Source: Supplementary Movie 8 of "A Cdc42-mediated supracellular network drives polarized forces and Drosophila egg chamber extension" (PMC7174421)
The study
The authors examine how actomyosin at the basal side of Drosophila ovarian follicle cells, the single-layered epithelium around the germline cyst, is organised and generates force while the egg chamber elongates. They use genetics, optogenetics and infrared femtosecond laser cutting, and test the role of the small GTPase Cdc42.

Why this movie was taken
It is a control single-cell cut, without the dominant-negative Cdc42 used in other movies. A living, dissected egg chamber, about stage 9, is viewed at the basal surface of the follicle cells. Red is MyoII-mCherry (non-muscle myosin II); green is mCD8GFP, a membrane marker expressed in clones. The basal medial actomyosin network of one cell is cut along a line parallel to the anterior-posterior (AP) axis. According to the methods, cut lines were always set horizontal in the image, so AP should run left-right and dorsal-ventral up-down. The exact frame of the cut is not stated. Single panel; the printed clock runs from 00:00 to 01:01 (min:s), 62 frames, about 1 s apart. Scale bar 5 µm.

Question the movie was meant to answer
How does the basal myosin network respond to a cut parallel to the AP axis, in which direction and how fast?

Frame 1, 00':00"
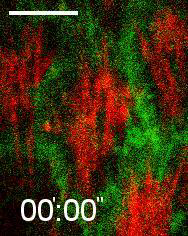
The follicle cells are seen here at their basal face, where they press against the basement membrane that encloses the egg chamber. Each cell carries a sheet of actin bundles loaded with non-muscle myosin II. From other work, these bundles lie around the chamber's circumference, are anchored to the matrix through integrin adhesions, and at about stage 9 contract in pulses lasting minutes. Together they act like a corset, resisting widening so that the growing chamber lengthens along AP.

MyoII-mCherry in the central cell forms roughly parallel strands along DV, in an array about 9 µm long and 4-5 µm wide. The narrow myosin-poor slit inside it runs with the strands, so it is probably a space between bundles. No break crosses them along AP, so the network looks intact and probably uncut. Neighbouring cells hold similar DV strands at differing densities, which would fit unsynchronised pulsing, though one frame cannot show this. mCD8GFP marks membrane around much of the central array.

A cut parallel to AP will sever these strands across their length. If they carry tension, the severed ends should retract apart along DV, and their initial speed would reflect tension relative to drag and anchorage. Myosin abundance alone does not reveal that tension.

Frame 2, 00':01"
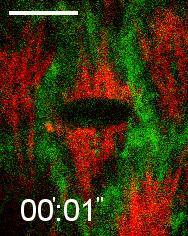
The cut has now severed the basal actomyosin network of the central cell, and its two halves have already begun to spring apart. Within about a second, a myosin-poor gap about 5 µm long along AP and 2.2 µm wide along DV spans nearly the whole array, dividing its DV strands into two stumps that still carry MyoII-mCherry. Neighbouring cells keep continuous strands that have not shifted, so the damage is confined to one cell.

The myosin pattern inside each stump has moved away from the cut by about 0.4-0.6 µm, toward that stump's own DV end, as expected if the bundles were under tension. This recoil accounts for a little under half of the gap. The remaining 1.2 µm or so is probably material the laser destroyed or bleached, since total MyoII-mCherry in the cell drops and mCD8GFP along the cut loses about half its signal. Further widening would reveal release of stored tension; a gap of fixed width that refills would favour bleaching. The flanking membrane remains largely in place, with no sign that the cell has collapsed.

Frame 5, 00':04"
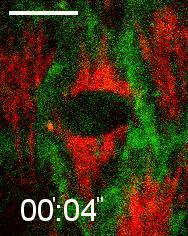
The severed bundles are recoiling, which shows that the network was carrying tension along DV. Between 1 and 4 s the myosin-poor gap opens from about 2.2 to 3.3 µm along DV while staying near 5 µm along AP, so it rounds from a slit into an oval. Both stumps retreat by similar amounts, about 0.5-0.6 µm each. This continued widening rules out bleaching alone, although the initial gap still includes material the laser removed.

The opening is fastest between 1 and 2 s (roughly 0.5 µm) and then slows, as expected when stored tension relaxes against viscous drag and adhesion to the matrix. The stumps' far DV ends hardly move, so the strands shorten toward ends that are probably still anchored. MyoII-mCherry looks denser in the stumps, especially near the cut edges, while each stump's total signal does not rise, so existing myosin is being compacted rather than newly recruited. mCD8GFP in the cut strip has already regained about half of what it lost, so the basal membrane there was probably bleached but remains continuous and fluid, while the myosin network does not return. The flanking membranes barely move, so the network retracts within the cell without visibly dragging its AP-facing sides.

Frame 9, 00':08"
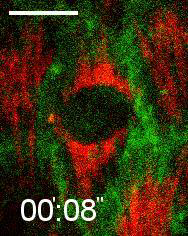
The severed bundles are still releasing tension along DV, but more slowly than just after the cut. The gap opens from about 3.3 to 4.2 µm along DV between 4 and 8 s, fairly steadily at roughly 0.2 µm/s, while staying near 5 µm along AP, so it is now almost round. Both stumps contribute, by about 0.4-0.5 µm each. Elastic recoil against drag and matrix adhesion could explain this slower phase, and motors still contracting the stumps might add to it; the movie cannot separate them.

The middle strands retract most, while myosin at the flanks lags and curves around the hole, which suggests lateral links to the cortex or adhesions. On one flank, a thin MyoII-mCherry strand joins a stump to a bright punctum that shifts about 0.6 µm opposite to that stump's retreat, so this edge material is probably held or pulled separately. The punctum also carries mCD8GFP, so it probably lies at membrane. Flanking membranes and neighbouring myosin arrays stay largely in place, so the response remains within the cut cell.

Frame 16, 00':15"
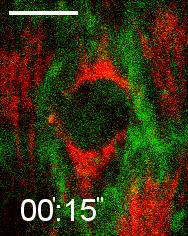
The severed bundles keep shortening toward their DV ends, but the recoil is running down. The gap grows from about 4.2 to 5.1 µm along DV over 7 s, averaging roughly 0.12 µm/s, a little over half the rate of the previous interval. Both stumps still contribute about 0.4-0.5 µm each, and the gap stays near 5 µm along AP, so release remains directed along DV. This decay fits stored tension dissipating against drag and adhesion, although continued motor-driven shortening of the stumps is still possible.

The outer part of each stump moves much less than its cut edge, so the strands are shortening rather than sliding as a block. MyoII-mCherry along the flanks still trails as tapered arms, giving the stump beside the punctum a forked edge, probably because lateral attachments hold it. The punctum now stays nearly still, so its earlier shift did not continue. mCD8GFP where the laser passed is back almost to its level before the cut, yet no MyoII network has refilled the hole. The membrane therefore appears continuous, and repair of the network beneath it is not yet evident.

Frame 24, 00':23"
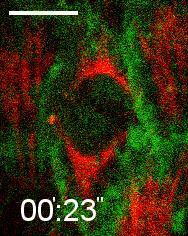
The severed bundles are still shortening toward their DV ends, but most of the recoil is spent. The gap grows from about 5.1 to 5.8 µm along DV in 8 s, roughly 0.08 µm/s, with both stumps giving up about 0.3-0.4 µm. It stays near 5 µm along AP, so the hole is now longer along DV. This slow creep fits residual tension relaxing against drag and adhesion, or slow motor-driven contraction of the stumps.

Lateral links still shape the retreat. The strand to the bright punctum persists and the punctum holds its place, consistent with an anchored site. Across the hole on the same flank, the other stump's tapered arm thins strongly as its shoulder pulls back, while the small spot at its tip stays where it was. A faint strand still reaches close to that spot, so this link is weakening but has not clearly let go. The two arms on the opposite flank remain. Flanking membranes hold, and no MyoII-mCherry refills the hole.

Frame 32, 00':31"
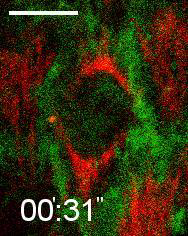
The recoil keeps slowing, but the severed bundles have not stopped. The gap lengthens from about 5.7 to 6.0 µm along DV in 8 s, roughly 0.04 µm/s, about half the previous rate but still a measurable advance. It remains near 5 µm along AP. Such slowing fits stored tension running out against drag and anchorage; slow motor-driven shortening of the stumps could still contribute.

The cut edge remains curved because lateral links persist. Both arms on one flank still reach toward the mCD8GFP-rich border. On the other, the strand toward the nearly stationary punctum persists, while the opposite stump's thinned arm comes away from the spot at its tip, leaving a myosin-poor break between them. The spot does not follow the stump, so this link has probably given way, although myosin loss from a strand too thin to detect would look similar. MyoII-mCherry neither refills the hole nor forms a closed ring around it, so network repair is still not evident.

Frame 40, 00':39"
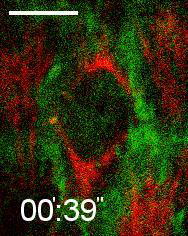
The severed network is still creeping open and has not yet reached mechanical balance. Between 31 and 39 s the gap lengthens by about 0.3 µm along DV, to roughly 6.3 µm, while staying near 5 µm along AP. That is about 0.04 µm/s, the same as in the previous interval, so the rate has stopped falling. The fast elastic release is over, and what remains is probably viscous yielding of the network and its attachments, or weak motor-driven shortening of the stumps.

The remaining lateral links still hold the cut edge. The strand to the bright punctum remains a narrow, continuous line and the punctum has barely moved. Across the hole on that flank, the opposite stump's shoulder stays depleted and a faint MyoII-mCherry spot sits isolated near the arm's former tip, consistent with a link that has let go. Both arms on the other flank still reach the mCD8GFP-rich border. MyoII-mCherry has neither refilled the hole nor closed into a ring.

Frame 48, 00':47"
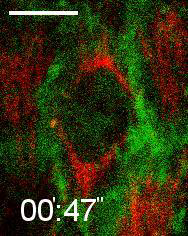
The severed network continues its slow creep along DV rather than settling. Over these 8 s the gap lengthens by about 0.3 µm, to roughly 6.5 µm, at close to the same 0.04 µm/s as before, and stays near 5 µm along AP. A steady crawl of this kind could be viscous yielding of the stumps and their anchors under residual tension, or slow motor contraction; the movie does not separate them.

The punctum drifts gradually by about 0.2 µm toward the stump it is joined to, opposite to its early shift. Neighbouring myosin arrays do not shift along DV, so this is a local movement, and the strand may be pulling on a slightly yielding attachment. The strand stays continuous, and both arms on the opposite flank still reach toward the mCD8GFP-rich border. MyoII-mCherry fades slowly in the stumps but also in the uncut neighbours, so bleaching explains most of the loss. The hole remains unfilled, with no closed myosin ring.

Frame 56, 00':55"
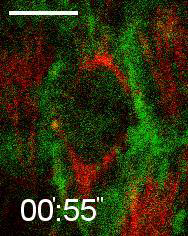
The severed network is still opening very slowly: over these 8 s the gap lengthens by another 0.2-0.3 µm along DV, to roughly 6.8 µm, and remains near 5 µm along AP. Both stumps back away slightly, so the DV anchors and lateral links slow the retreat without yet fully stopping it. The similar crawl since about 23 s fits viscous yielding or weak motor activity better than a network already at rest.

The punctum moves only about 0.1 µm further toward its stump and its strand remains continuous, so this link has not failed. On the opposite flank, the punctum-side stump's arm keeps a bright segment and still reaches the mCD8GFP-rich border, where a short finger of mCD8GFP-marked membrane lies against it. That finger may be part of the attachment; in other work, filopodia from neighbouring follicle cells penetrate the actomyosin cortex and can anchor it (PMC7961075). Nearly a minute after the cut, no MyoII-mCherry network has refilled the hole or formed a closed ring, so any network repair must be slower than the recoil.

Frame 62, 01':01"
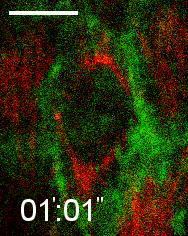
The severed network has now almost stopped opening: the gap is about 6.6-7.1 µm along DV and 5 µm along AP, and it grows by no more than about 0.1 µm in these 6 s. One lateral attachment is still rearranging, however. The punctum is steady until about 59 s, then moves roughly 0.5 µm in 2 s away from its stump, reversing its slow drift, while its mCD8GFP signal fades. The stumps do not follow, so this is not tissue drift, and a faint strand still joins punctum to stump. The strand may have yielded, or cortex on the far side may be pulling; turnover between neighbouring myosin patches could look similar. The site is therefore less firmly anchored than its earlier stillness suggested.

On the opposite flank, the dim arm tip is still visible, so loss of that link is not supported. Over the minute, the cut released tension along DV in two phases, a fast recoil that largely decayed within about 20 s and then a creep of about 0.04 µm/s until about 55 s, without MyoII-mCherry refilling the hole or forming a closed ring.

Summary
Follicle cells carry basal actin bundles with non-muscle myosin II, aligned along DV. From other work, these are anchored to the matrix and help the egg chamber lengthen by resisting its widening. At 0 s the central cell's MyoII-mCherry array was intact. By 1 s the laser had divided it into two stumps, separated by a gap of about 5 µm along AP and 2.2 µm along DV, and each stump had already sprung back by about 0.4-0.6 µm. Both kept retreating along DV, lengthening the gap to about 3.3 µm at 4 s, 4.2 µm at 8 s, 5.7 µm at 23 s, 6.3 µm at 39 s and 6.6-7.1 µm by the end. A fast recoil (time constant about 7 s) gave way to a slow creep that nearly stopped only after about 55 s. The cut edges moved more than the far DV ends, so the strands shortened and compacted rather than slid. Flanking membranes and neighbouring arrays largely held. mCD8GFP returned to the cut strip, about half by 4 s and nearly all by 15-20 s, whereas the MyoII-mCherry network neither refilled the hole nor formed a closed ring within the minute.

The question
The network answers a cut parallel to AP by recoiling along DV, perpendicular to the cut. Displacement of the myosin pattern implies roughly 1 µm of opening in the first second. Between 1 and 2 s the gap opens at about 0.5 µm/s; the rate averages 0.2 µm/s from 4 to 8 s, 0.12 from 8 to 15 s, 0.08 from 15 to 23 s and about 0.04 from 23 to 55 s. About half the opening seen after 1 s is complete by 10-11 s. Frames from 0 to 23 s show the recoil best; 23-55 s show the creep.

The movie answers direction clearly but speed only partly: the first second is a single step, and a little over half of the initial gap is probably laser-removed material. One cell cut in one orientation cannot show whether AP tension is lower, nor test Cdc42. In the companion control cut along DV (Supplementary Movie 9), the slit widens only from about 1.1 to 1.35 µm, in line with the much lower AP tension reported for stage 9 (PMC7961075).

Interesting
1. Myosin at the flanks lags, leaving tapered arms (8-61 s); one arm thins from about 15 s and comes away from the spot at its tip by about 30 s. Lateral links to cortex, adhesions or filopodia of neighbouring cells, which can anchor the cortex (PMC7961075), may share load. The lag is clear, the links are likely. Test: image integrin or talin and E-cadherin with F-actin, then cut individual arms.

2. A punctum carrying MyoII-mCherry and mCD8GFP on one flank moves opposite to its stump early (4-8 s), drifts back slowly, then moves away again at 59-61 s while the stumps stay still. It may be a yielding adhesion, a filopodial contact or a site pulled by nearby cortex. Confident that it moves; unsure why, since myosin turnover could look similar. Test: faster imaging with adhesion markers, and cutting its strand.

3. The membrane signal recovers over the cut while the myosin network stays absent, so the basal membrane is probably continuous and only the network beneath it is severed. The slow creep may be viscous yielding of matrix anchors or weak motor activity, with repair slower than a minute. Fairly sure of the persistence, less of the cause; bleaching, seen in neighbours too, could hide weak reassembly. Test: image for longer with an F-actin marker, and repeat cuts with myosin inhibited, or after reducing integrin or digesting collagen IV.

